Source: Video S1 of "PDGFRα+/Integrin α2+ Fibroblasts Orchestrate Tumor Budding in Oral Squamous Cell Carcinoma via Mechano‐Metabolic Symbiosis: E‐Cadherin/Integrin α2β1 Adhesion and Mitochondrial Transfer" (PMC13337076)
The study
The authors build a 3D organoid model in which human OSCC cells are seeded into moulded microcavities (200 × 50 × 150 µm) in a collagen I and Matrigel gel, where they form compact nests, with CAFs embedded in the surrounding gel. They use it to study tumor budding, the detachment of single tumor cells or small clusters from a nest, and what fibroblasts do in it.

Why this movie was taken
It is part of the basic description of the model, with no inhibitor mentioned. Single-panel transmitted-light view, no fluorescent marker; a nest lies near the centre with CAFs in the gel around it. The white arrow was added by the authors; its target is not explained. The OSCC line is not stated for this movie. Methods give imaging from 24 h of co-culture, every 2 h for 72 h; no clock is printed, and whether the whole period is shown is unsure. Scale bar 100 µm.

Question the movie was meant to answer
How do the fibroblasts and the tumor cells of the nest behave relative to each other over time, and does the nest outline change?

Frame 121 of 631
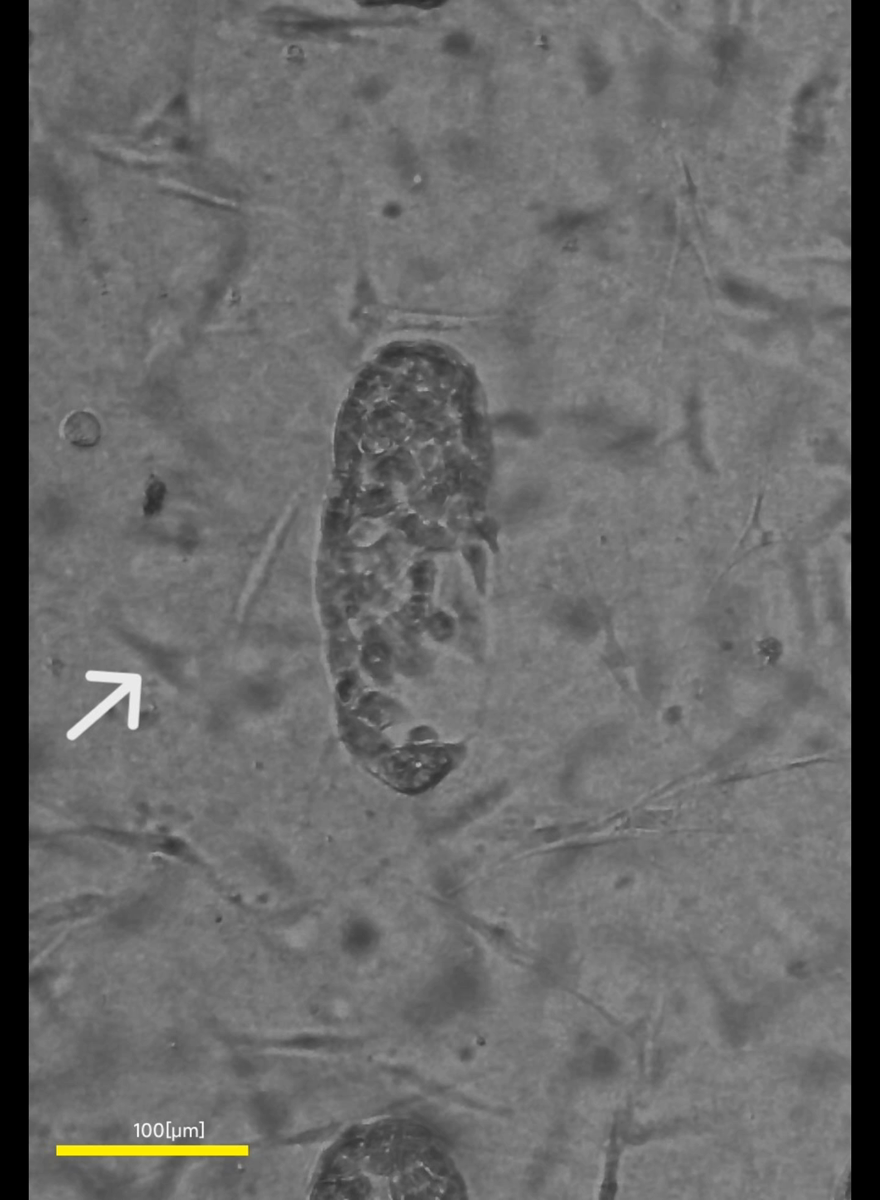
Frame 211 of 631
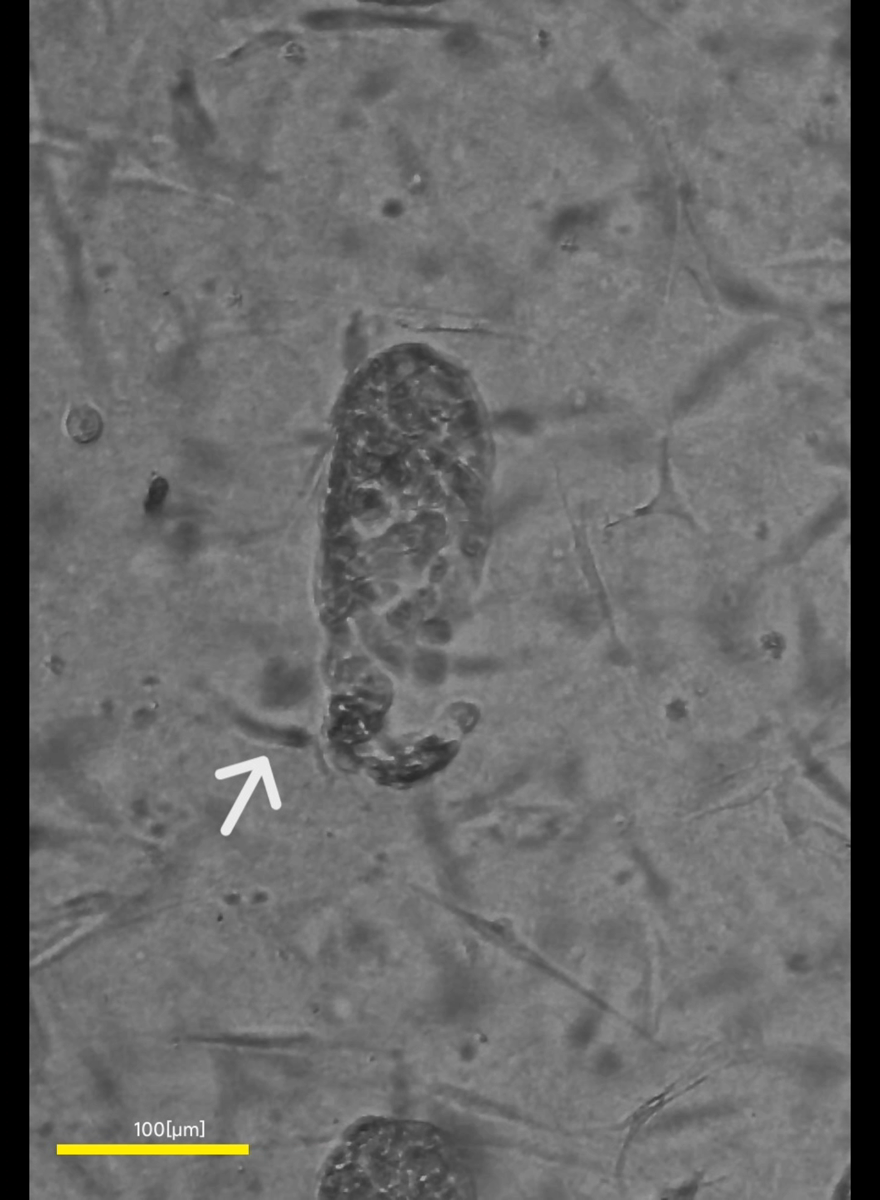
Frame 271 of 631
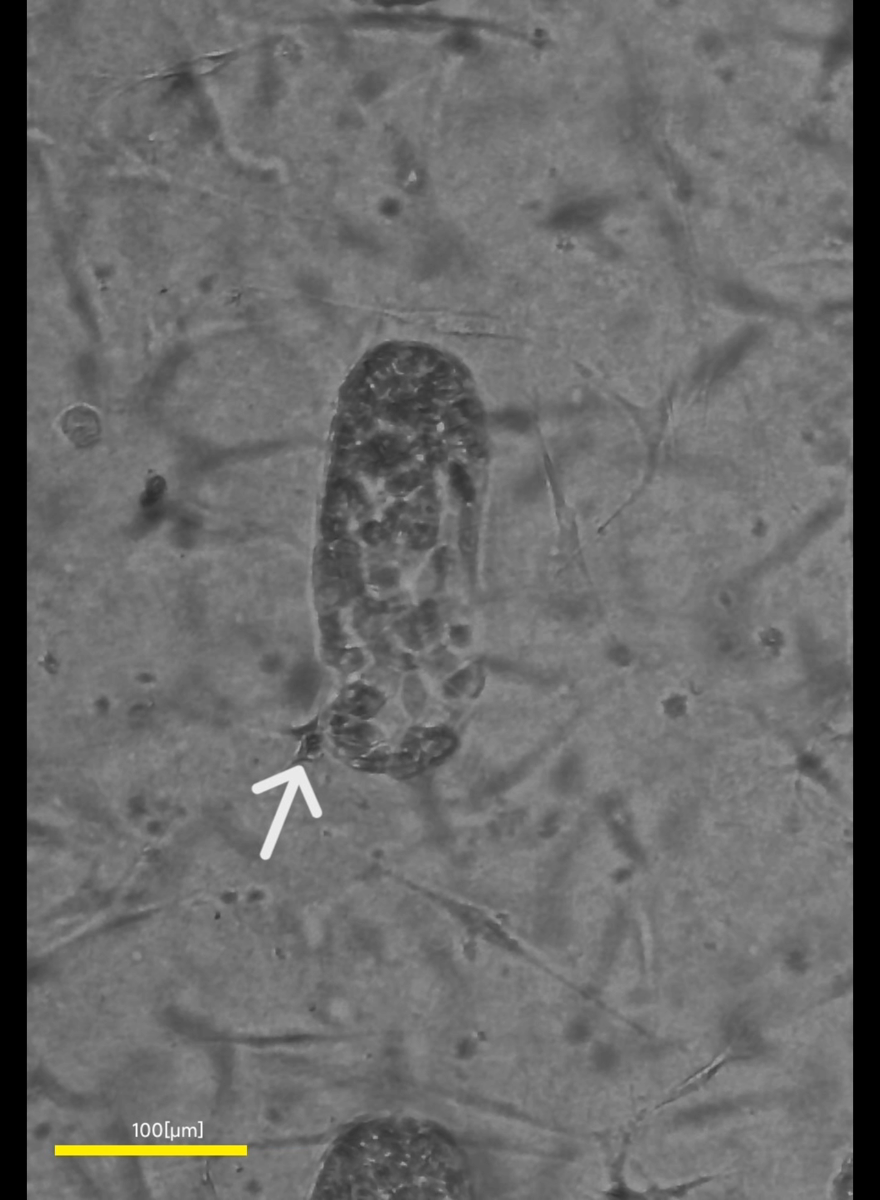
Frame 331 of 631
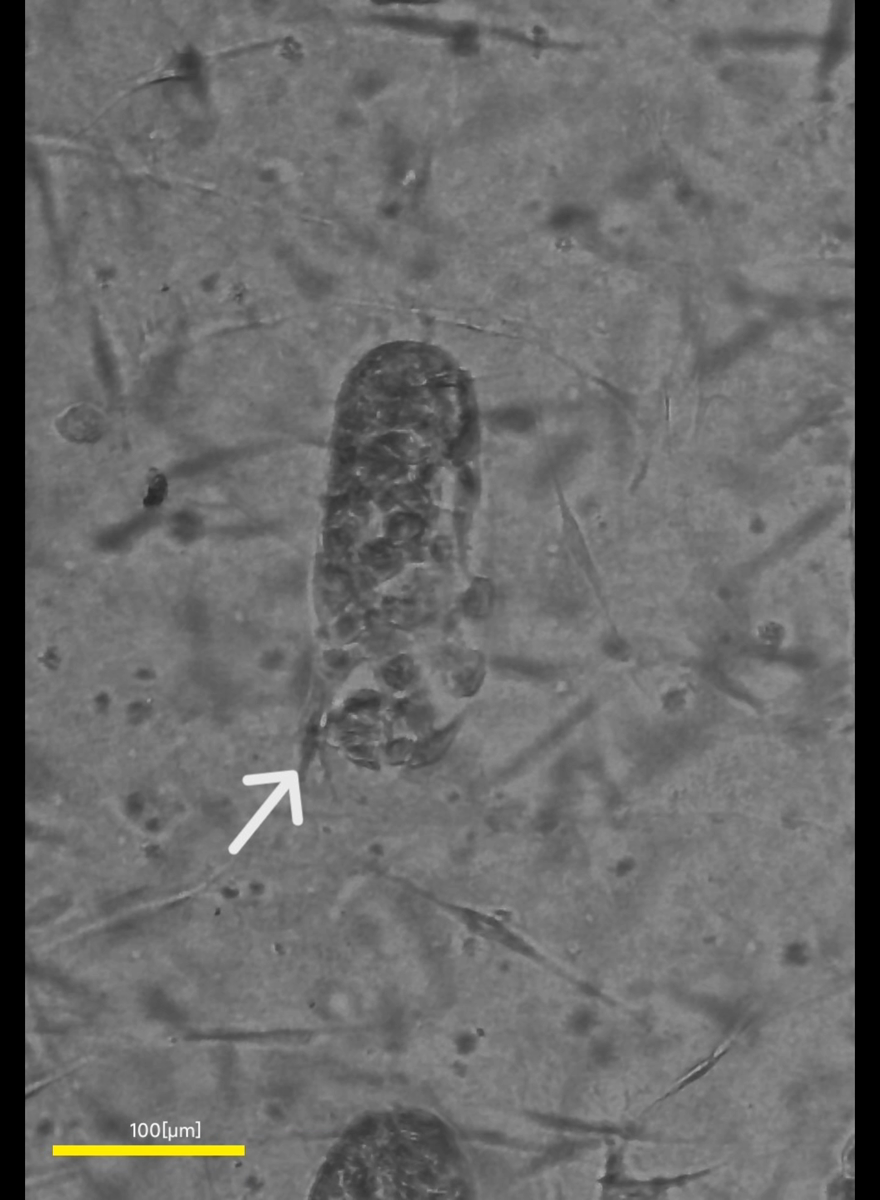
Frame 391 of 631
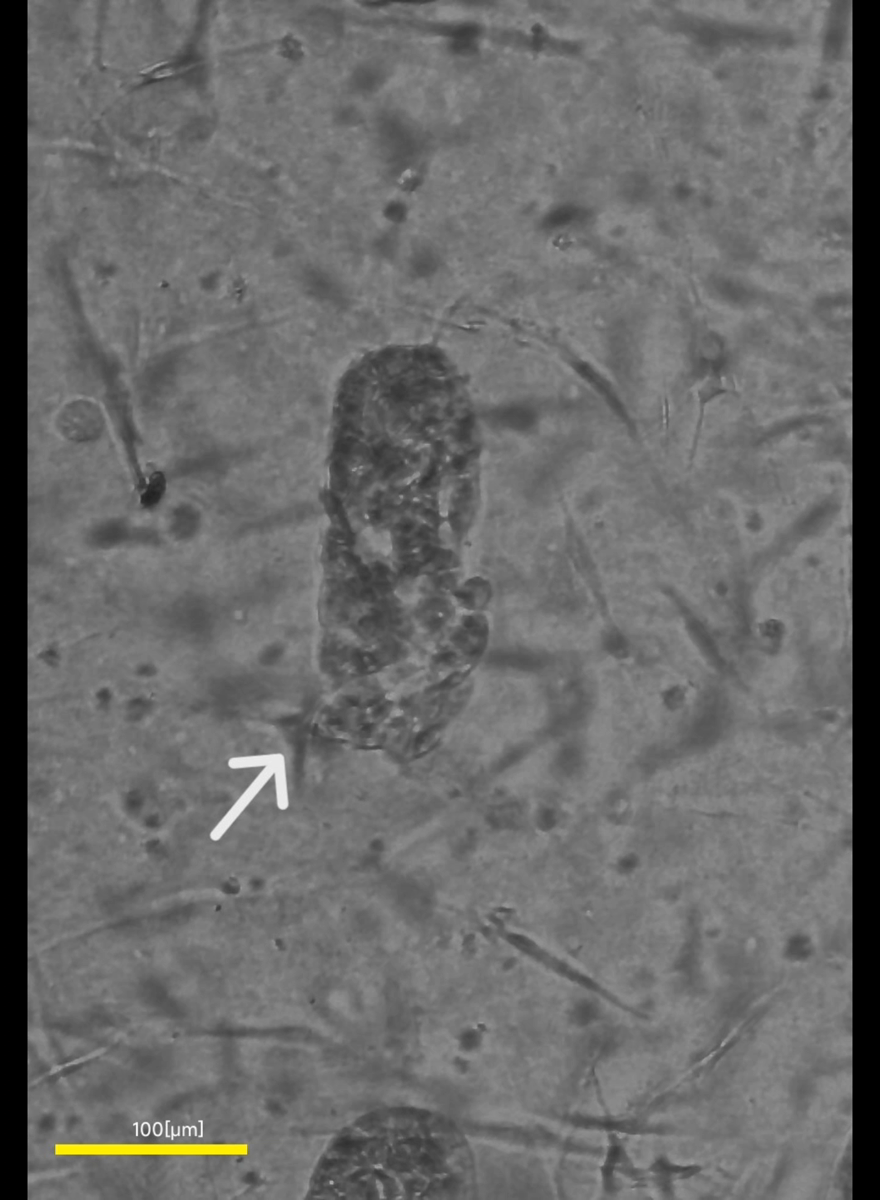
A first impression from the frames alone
The marked CAF appears to go out roughly the way it came in, and the outgrowth lies on that route. Frames: the CAF approaches the corner from the gel beside the flank (121-211). From 458 to 617 it stretches back into the same sector, its outer part passing close to where it began, with the segment at the inner end of this path. Inference: the inward trip may have opened or aligned a collagen track that the CAF reuses and carcinoma cells can enter, so the path could matter as much as pulling. The notes describe arrival and exit but not this overlap. Identity is less certain around 451-458, when two blurred bodies lie at the corner.

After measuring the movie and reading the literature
Fibroblast's way out only loosely matches way in
In one oral cancer nest, a fibroblast arrives at a corner and a strand later leaves that corner into the same part of the gel, but it runs beside the inward path rather than on it, may involve a second fibroblast, and no track in the gel can be seen.

What the claim needs and lacks comes first. A reused track requires collagen imaging, labelled fibroblasts and removal of the fibroblast after arrival; none can be done on this transmitted-light movie. The tests that could be run mostly went against it.

The movie shows a fibroblast (CAF) reaching the lower-left corner of one carcinoma nest, and later a strand stretching from that corner into the gel. It holds 21 distinct stills, which I rescaled and registered; debris specks then hold to about 2-6 µm.

Seen: in this one nest, arrival and exit share a corner and a sector. The chord from the frame-121 position to the corner is within 1° of the strand axis, though the final approach is 14-18° off it.

Against exact retracing: 0 of 15 inward positions fall on the final strand, and 1 of 16 after correcting for gel deformation, with a mean offset of 6.4 µm for a strand 7-8 µm wide. No dark line remains on the corner and middle parts of the inward path while the cell sits at the corner; the same test detects the cell and the strand. A second strand leaves the same corner along a lane with no earlier occupant; a signal there at frames 241-301 is an arrow artefact. So 1 of 2 strands fits even the loose claim. About 13% of random lanes beside the nest (32 of 240) were occupied at some time.

Identity is open. A second blurred body sits on that side from frame 271. It darkens 1.64-fold by frame 451, against 1.02-1.23 for seven other objects, the gap to the corner fills, and the frame-451 arm ends on it. However, another blurred body darkened 1.73-fold by frame 391, so focus or depth is not excluded. A link or handover to this second fibroblast is my leading reading, at about 50%.

Video S2 repeats the loose form in 1 of 1 outgrowth: the earlier process lies inside it at 36 of 36 sampled points, but in its central half at only 8 of 36. It was a cell-occupied lane from early on.

The paper reports migration in, contact and retraction with pulling. Fig 1F is captioned as the CAF trajectory, but no figure could be opened. Route reuse is not discussed in the text or supplements read.

The nearest known work is CAF tracks followed by carcinoma cells, with path memory and migration along fibroblast protrusions. What is left is a loose overlap of sectors in author-chosen nests; its cause is untested.

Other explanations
(1) Same CAF keeps contact and retracts or re-elongates into the same sector without any track (the authors' sequence), about 30%. For: one corner contact; a short arm already points outward at f391-421. Against: the second body. 
(2) Same CAF, or its followers, reuse a track made on the way in, about 8%. For: chord within 1°. Against: 0 of 15 positions on the strand (1 of 16 after gel correction), the second strand from the same corner had no earlier occupant, no residual line. The needed tests, collagen imaging and CAF removal, cannot be run here. 
(3) Pre-existing matrix alignment or chance, about 12%. For: 13% of random lanes are occupied at some time, and this is an author-selected nest. Against alignment: the structure-tensor histogram of the rest of the gel has no clear lasting peak at the strand's 32° (30-45° bin 0.054-0.141, uniform 0.083); it reads cells, not collagen. 
(4) Stage or scale artefact making the overlap: rejected for the sector (errors 2-6 µm over 110 µm). It still limits the offset: 6.4 µm mean against a residual of up to 2.3 µm.

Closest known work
Nearest opened: PMC4782997 (passages read; shares the senior author). CAFs sit at the front and salivary carcinoma cells follow their tracks, MMP-dependent. Left as new: only that a CAF first comes in and then goes out into the same sector, which the source text already describes apart from the route comparison. 
PMC8257581 (passages read): cells retrieve their own path through footprints; micropatterned 1D/2D, no nest. 
PMC10431708 (passages read): CAF membranous tracks as spatial memory followed by cancer cells, also seen in 3D collagen; no return trip to a nest. 
PMC6342997 (passages read): cancer cells migrate along fibroblast protrusions in collagen; mixed spheroids. 
PMC8375131 (passages read): fibroblast-led invasion, citing Gaggioli 2007 and Labernadie 2017, which were not opened. 
My searches found no paper on a CAF leaving a nest along its own inward track.

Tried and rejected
Raw-frame overlay: stills differ in scale and position. 
Residual line along the inward path: none; blind to collagen. 
Ambient orientation: no clear lasting peak. 
Edge sharpness as depth: 0.11-0.13 inbound, 0.086-0.092 at f391-451, 0.125-0.166 for the strand; focus and depth not separable. 
Automatic minimum for the second body locked onto the nest edge in f241-301, f361 and f391; replaced by fixed windows. 
Apparent earlier cell on the second strand's lane at f241-301: rejected as an arrow artefact. 
My first estimate that gel movement explains about 3 µm of the offset: the affine map changes the mean by only about 1 µm.

